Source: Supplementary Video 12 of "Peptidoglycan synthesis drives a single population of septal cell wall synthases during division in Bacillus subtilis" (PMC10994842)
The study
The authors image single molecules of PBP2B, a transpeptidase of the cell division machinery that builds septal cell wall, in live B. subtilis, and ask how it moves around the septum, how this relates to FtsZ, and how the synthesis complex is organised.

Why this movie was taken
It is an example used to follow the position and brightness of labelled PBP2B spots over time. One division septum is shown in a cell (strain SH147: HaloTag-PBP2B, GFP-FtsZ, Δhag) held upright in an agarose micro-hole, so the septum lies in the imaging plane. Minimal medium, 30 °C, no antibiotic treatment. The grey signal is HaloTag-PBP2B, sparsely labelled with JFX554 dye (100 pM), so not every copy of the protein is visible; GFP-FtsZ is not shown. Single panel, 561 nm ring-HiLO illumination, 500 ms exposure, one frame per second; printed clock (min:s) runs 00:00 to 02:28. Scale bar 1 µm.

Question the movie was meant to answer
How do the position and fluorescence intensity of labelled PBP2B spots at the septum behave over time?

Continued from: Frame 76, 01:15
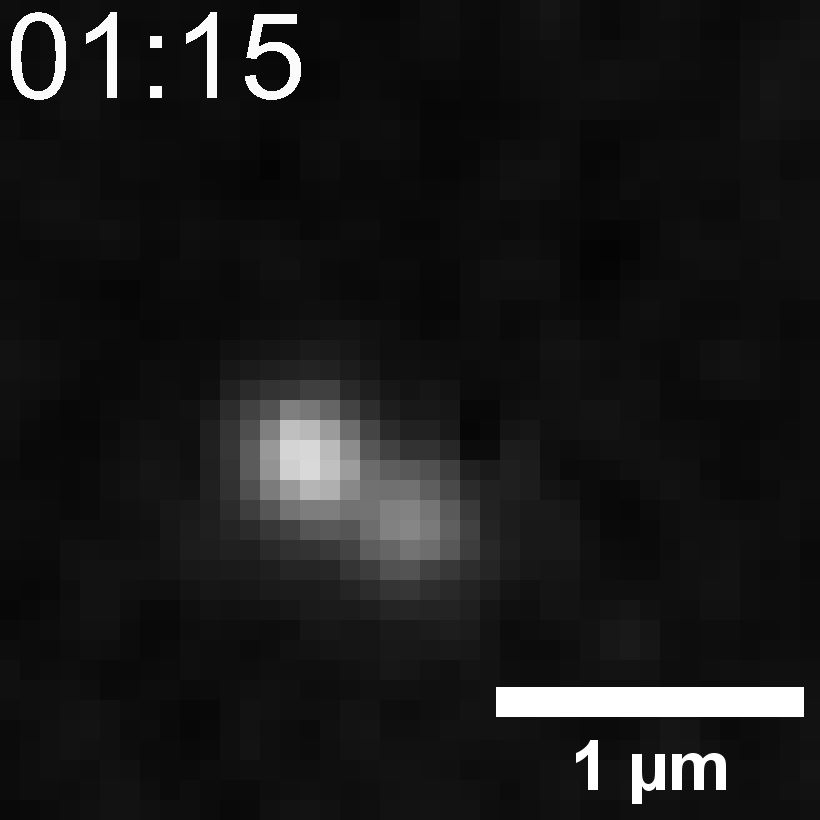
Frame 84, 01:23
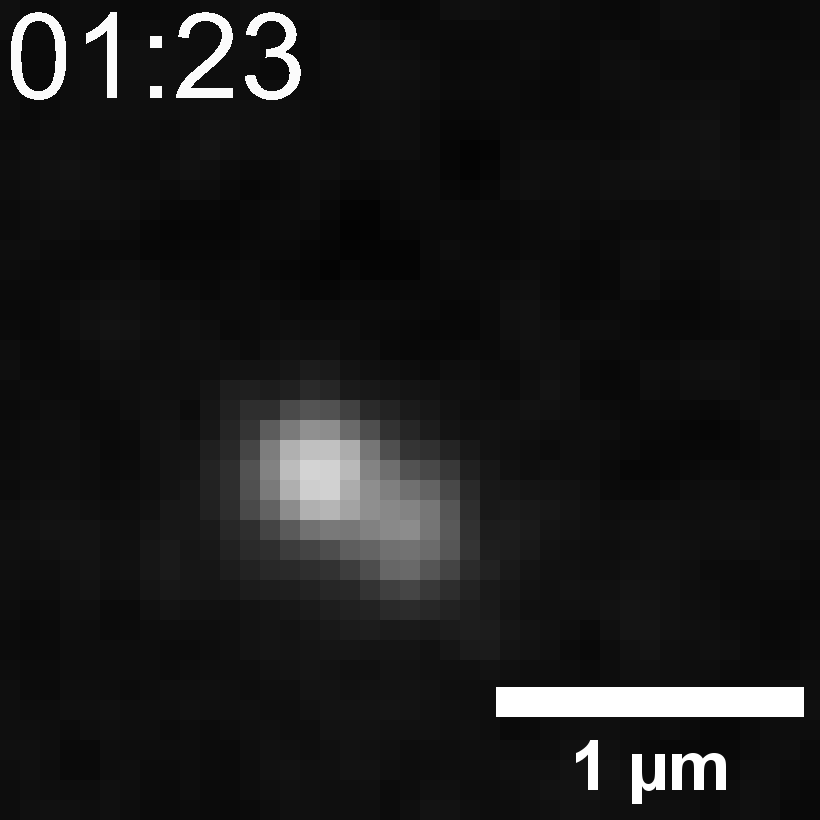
The older PBP2B population has begun to creep toward its neighbour. Its centre shifts progressively by about 55–60 nm along the ring between 01:15 and 01:23, near 8 nm/s, while the neighbour stays within about 20 nm. Their spacing falls from about 0.41 to 0.36 µm, which neither uniform cell drift nor a turning cell can explain. The roles I gave at 01:15, older complex nearly stalled and newcomer moving, therefore do not persist, and each complex may alternate between slow movement and pausing. Overlap between the spots is too small an effect to produce this shift.

The brighter population keeps its raised intensity for the full 8 s, with only small fluctuations, so the step at 01:15 was lasting, which favours one extra labelled copy over flicker. Its width matches that of the single-copy spot while it moves. If the two copies sat in different complexes closer than the diffraction limit, movement of just one would carry the combined centre at half that complex's speed and eventually broaden the spot. Their staying together favours shared transport, but over so short a distance does not prove it.

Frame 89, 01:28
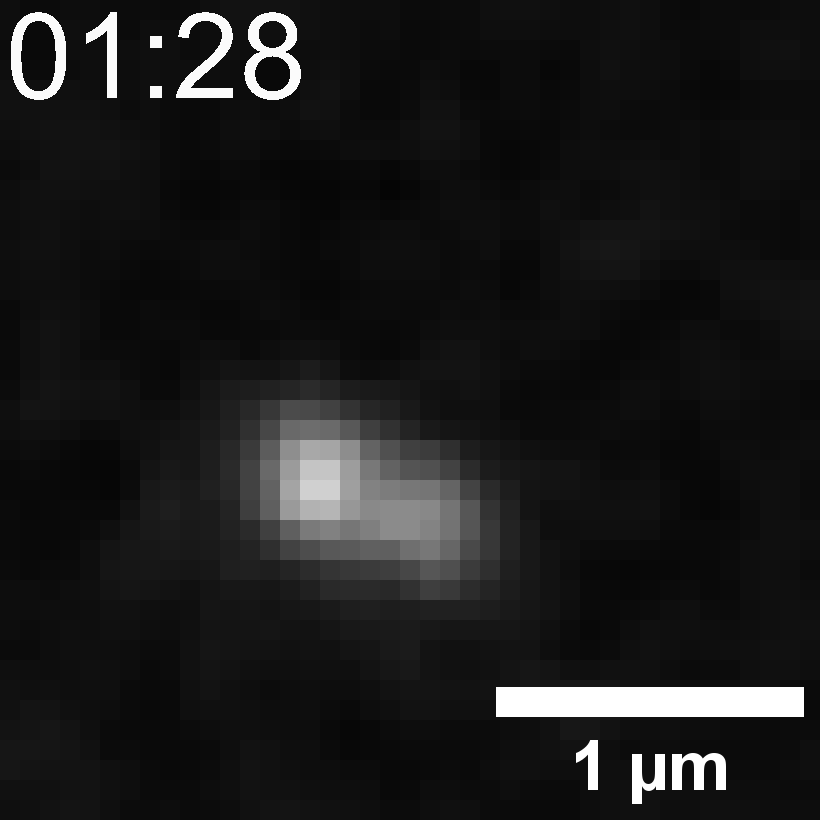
Both labelled PBP2B populations stay bound to the septal machinery and keep moving, with no resolved arrival or loss over these 5 s. The brighter, older population advances another 30 nm along the ring at about 6–7 nm/s, so the creep it began at 01:15 continues, about 85 nm in 13 s. The neighbour resumes movement in the same sense around the ring, shifting about 60 nm at roughly 11–14 nm/s, mostly after 01:25, and their spacing widens slightly to about 0.38 µm. Because the two sit at different points on the curve, they travel in different directions across the cell, each along the ring, which a sideways drift of the cell would not produce. A slow rotation of the cell could carry both in one sense, but not the earlier alternation in which one moved while the other stood still.

The brighter population peaks slightly around 01:24–01:25 and dips at 01:28 without a lasting step. Its raised level has therefore held for about 13 s, still favouring an extra labelled copy, and both copies appear to advance as one spot. The two populations have now been visible for at least 57 s and 29 s, assuming no unnoticed replacement, which points to stable septal complexes.

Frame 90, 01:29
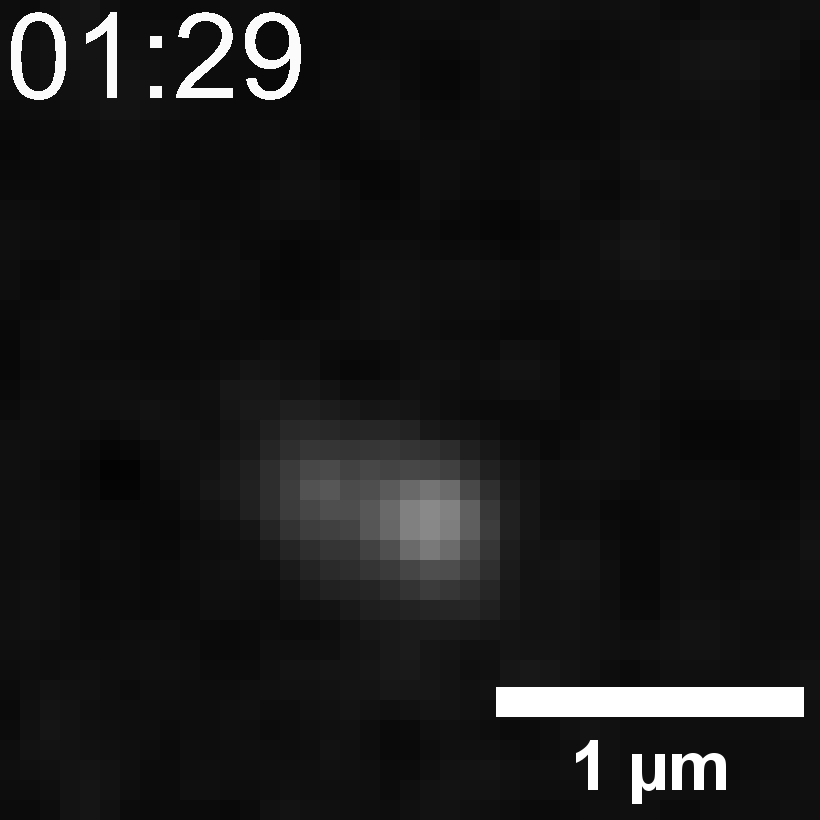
The older PBP2B population has lost most of its labelled copies within a second. Its peak falls by roughly two-thirds while its neighbour keeps its brightness, so neither focus loss nor a general fall in illumination explains the drop, and the lost signal did not pass to the neighbour. The loss is about as large as the neighbour's whole signal or slightly more, which supports more than one labelled copy here since 01:15. One copy probably bleached or left. The remnant is dimmer than expected for one full copy, so a second may have gone partway through the exposure; the next frames must show whether it persists. Near-simultaneous loss would fit copies leaving together in one complex, but independent bleaching is also possible.

The remnant lies within about 30 nm of its earlier position, a little farther along the ring in the direction this population has been creeping. The neighbour shifts only about 15 nm, so it shows no clear movement in this second.

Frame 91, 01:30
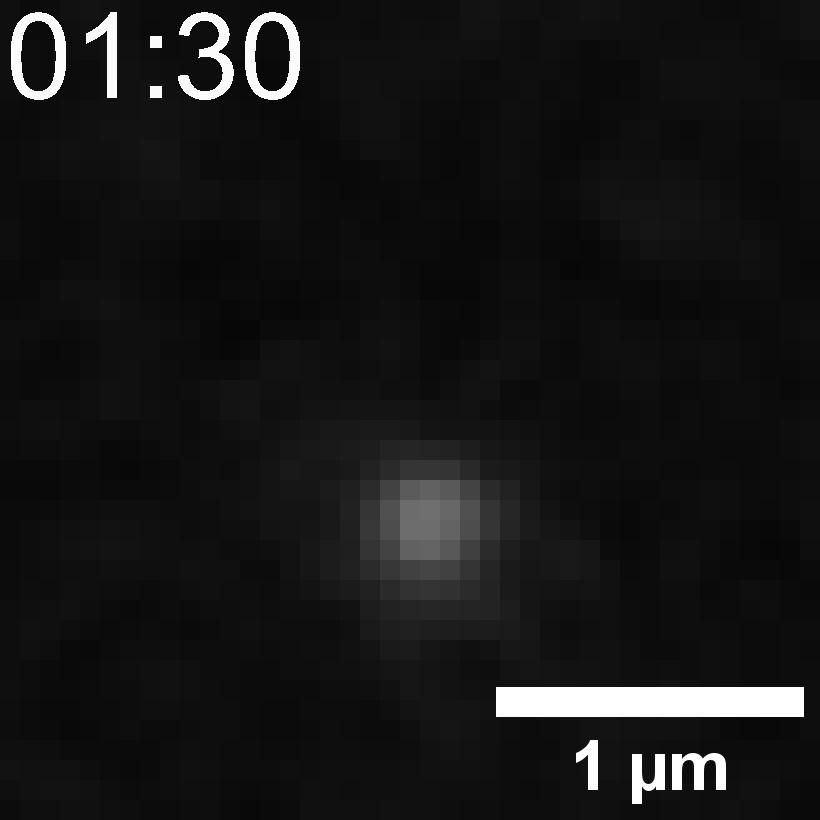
The older PBP2B population has now lost all its visible labelled copies, about 58 s after it appeared. The remnant falls to near background within a second, with no new spot elsewhere on the ring. The neighbour gains nothing, so the missing molecules did not merge with it.

The remnant lasted only one frame, so 01:29 was probably not a stable one-copy level. Both copies could have gone together about a third of the way through that exposure, leaving about a third of their signal. I suggested then that one copy had gone first, but a single joint event now fits at least as well. Copies sharing a complex could be released together, though two dyes bleaching by chance within about a second would look similar.

The neighbouring PBP2B stays bound, now for at least 31 s, within half a pixel of its place. Its peak is about a fifth lower, probably flicker plus lost overlap, not the loss of a copy. With no second spot as reference, later shifts again cannot be separated from cell drift.

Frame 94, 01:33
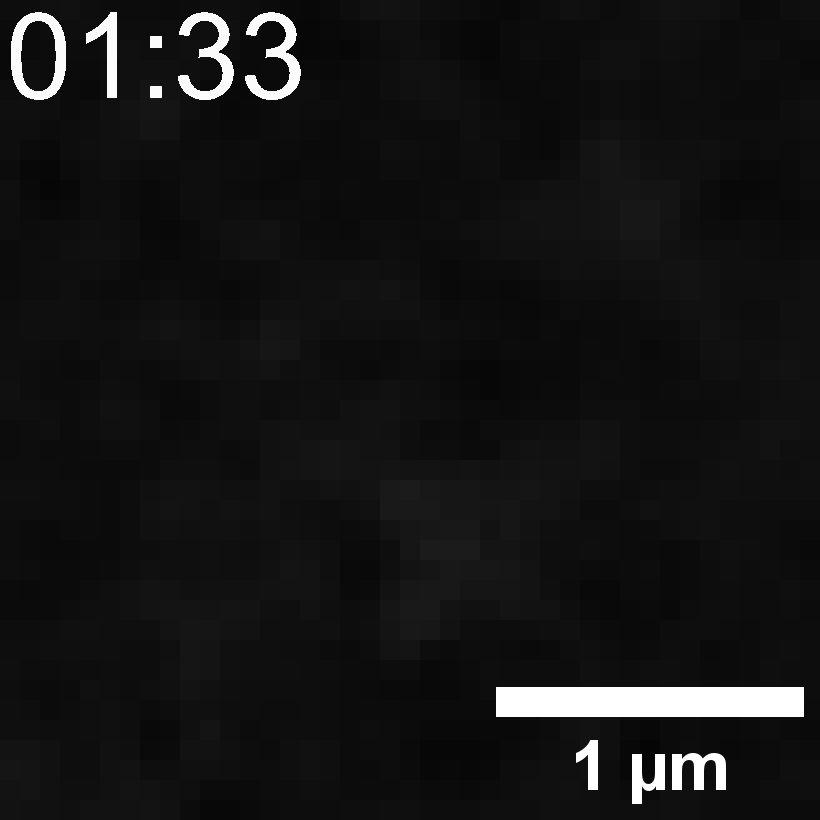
The septal machinery has lost its last visible PBP2B, at least 33 s after this population joined the older one. The molecule stays bound through 01:32 with only a modest dip in brightness, then falls to near background by 01:33. That single drop, without a resolved intermediate level, favours one labelled copy. If so, its brightness serves as a rough one-copy reference and strengthens the case that the older population carried two copies after doubling at 01:15.

No spot appears elsewhere on the ring, so PBP2B did not visibly relocate. Bleaching and release into the fast-diffusing membrane pool remain indistinguishable, and a sudden focus change cannot be ruled out without a second spot. The two populations vanished about 3 s apart, so they did not leave together.

The molecule advances another 25–30 nm from 01:30 to 01:32. Over its visible life from 01:02 it has crept about 160 nm along the ring, always in the same sense but with a pause, averaging about 5 nm/s. Unlabelled or bleached synthases may still be building the septum.

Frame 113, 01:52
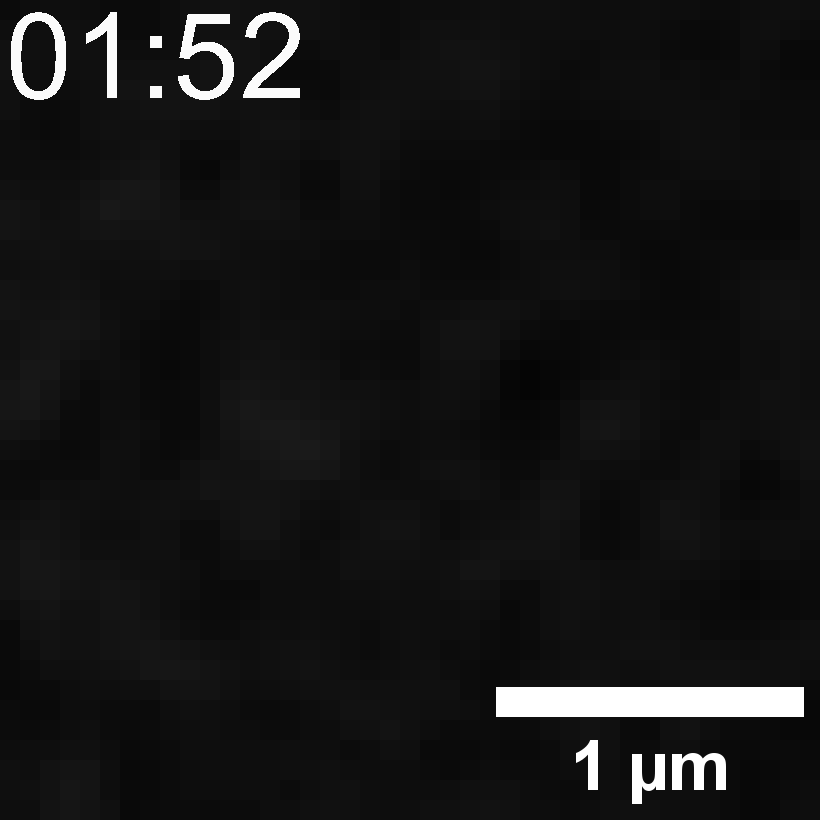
The septum shows no bound, labelled PBP2B over these 19 s. The faint residue left at 01:33 is gone a second later, which fits a molecule that bleached or left partway through that exposure. Afterwards the signal only flickers at background level, in places that do not repeat.

Because the last molecule does not reappear, a blink of a few seconds is an unlikely cause of its loss, though a longer dark state remains possible. No labelled copy has been captured either: every one-second frame is empty, so only a visit much shorter than a second could have been missed. The earlier dark spell, from about 00:17 to 00:28, ended with a new spot, so the silence need not be permanent. With sparse labelling, and a pool probably thinned by bleaching, long gaps are expected even if unlabelled synthases keep exchanging and building the septum. A focus change still cannot be excluded while nothing is visible.

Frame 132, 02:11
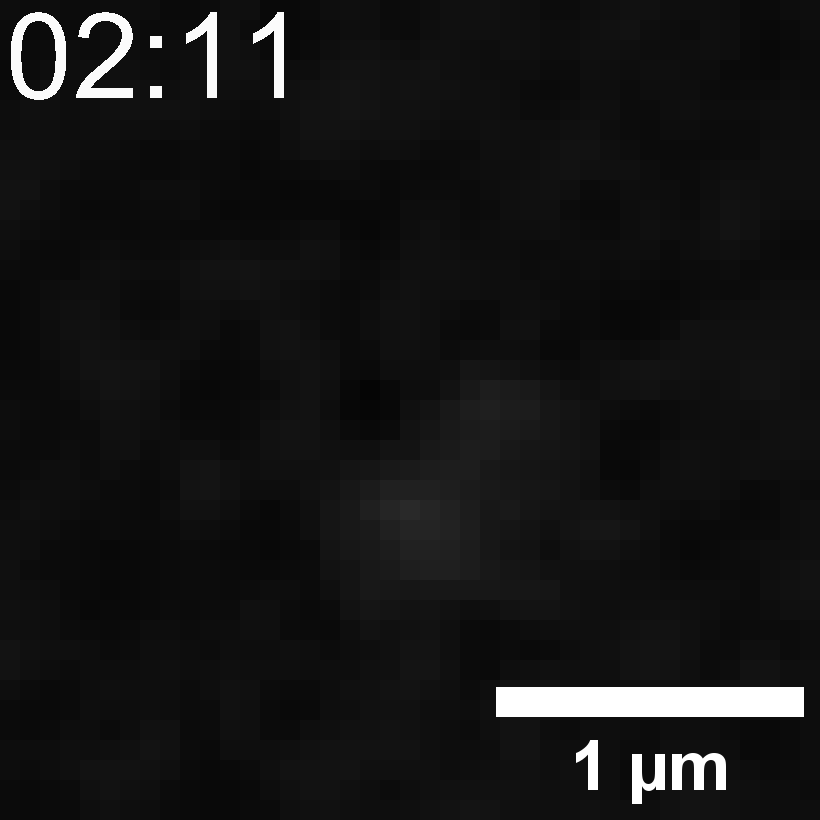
Labelled PBP2B has probably returned to the septal region, but it does not yet look firmly bound. The septum shows no spot in any frame from 01:55 to 02:10, then at 02:11 a dim patch appears, with a brighter lobe and a weaker extension reaching about 0.4–0.5 µm from it. The earlier bound molecules made compact spots. Two dim spots of that same compact width, about 0.4 µm apart, account for this patch slightly better than one elongated smear, so two weakly visible molecules are the better guess, either just captured, recovering from a dark state or lying out of focus.

One PBP2B moving through the membrane is the alternative, but the patch is small for that: fast-moving B. subtilis PBPs diffuse at about 0.5–0.6 µm²/s [PMC11940910], which would spread one molecule over about a micrometre in a 500 ms exposure. A slower or briefly held molecule could still look like this. The focus change I left open is not ruled out either. Compact spots persisting here would support capture, while disappearance would favour a passing molecule. One frame gives no binding time, and the low brightness gives no reliable copy number.

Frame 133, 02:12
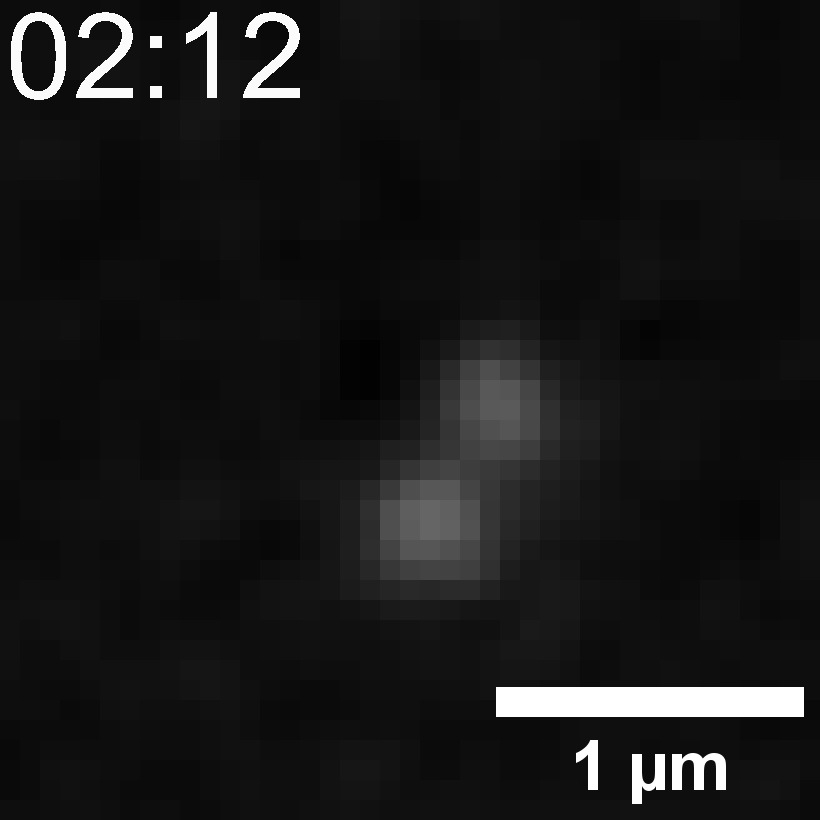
Two separate labelled PBP2B populations now appear held in septal complexes about 0.45 µm apart. Each forms a compact spot of similar brightness, close to the main lobe or weaker extension seen at 02:11, which fits that patch being these same two sites seen dimly.

Both sites had roughly a fifth to a third of their present signal a second ago, so they brightened almost together. Two captures or dye recoveries partway through the same exposure could do that, but it would be a coincidence for complexes this far apart. A shared cause, such as the septum returning to focus, is at least as likely, and would mean that PBP2B may have been bound here during part of the dark spell.

One of the two spots lies within about 20 nm of where the last molecule vanished at 01:32–01:33. It may be that same PBP2B, visible again after a long dark state or loss of focus and nearly stationary meanwhile, or a new copy captured at the same site; it could also be chance. The similar brightness suggests similar labelled copy numbers, perhaps one each. No movement is resolved yet, but a pair again provides a reference against cell drift.

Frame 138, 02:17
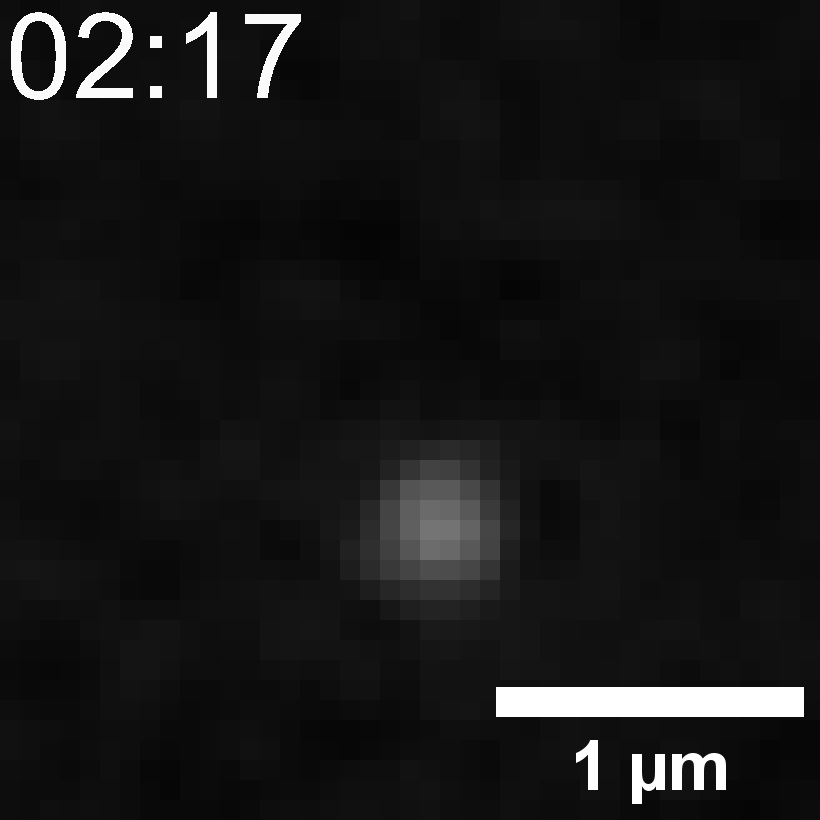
One of the two labelled PBP2B populations has left or bleached, while its neighbour stays bound to the septal machinery. Both hold compact spots about 0.45 µm apart through 02:16, so these were stable associations lasting at least 5 s. The lost population is slightly dimmer at 02:16, then falls to background by 02:17. That essentially single drop favours one labelled copy, and the small dip before it could be flicker or a loss late in that exposure.

The survivor keeps its brightness, at most slightly raised, so neither a merger nor a general focus loss explains the disappearance. Bleaching and release into the fast-diffusing pool remain indistinguishable. Although the two sites brightened together, they lose label independently, as expected for separate complexes; whether a focus change revealed them is still open.

Their spacing stayed nearly constant, so neither complex clearly moved relative to the other. The survivor's shift since 02:12 is under 20 nm, which would fit movement at a few nanometres per second but is too small over 5 s to tell from pausing.

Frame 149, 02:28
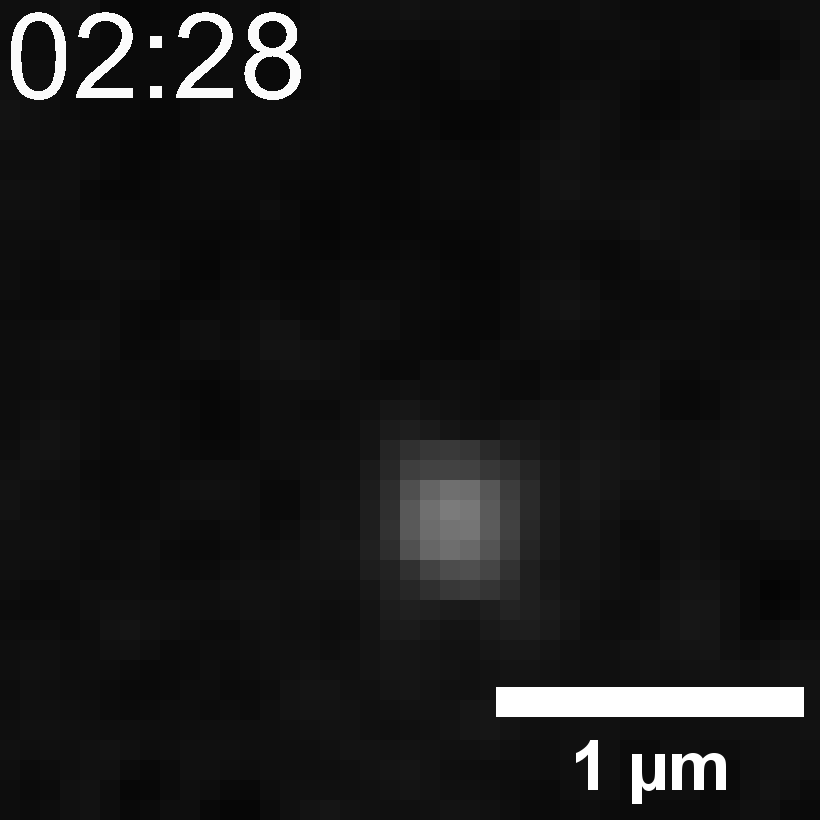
The surviving PBP2B stays bound to the septal machinery until the recording ends, at least 16 s after it became clear at 02:12. It remains compact and nearly constant in brightness, so it neither gains nor loses labelled copies, and its true binding time is longer than we can see. The lost neighbour does not return. A faint, diffuse patch at 02:24 could be PBP2B passing through the membrane, but it is barely above background and does not persist.

The complex shifts gradually along the ring, about 50–60 nm in 11 s or 4–5 nm/s, several times the scatter of single positions. That fits a very slow synthase, though drift of the cell could also explain it without a second spot.

Across the movie, labelled PBP2B stays bound for seconds to about a minute, creeps slowly along the ring with pauses, and changes brightness in abrupt steps. The first long track ran one way around the ring and the three later ones the other way, so one steady drift or rotation of the cell cannot explain them all. Some complexes may hold two labelled copies that move together, but this one septum cannot establish how many copies a complex contains or what drives its motion.

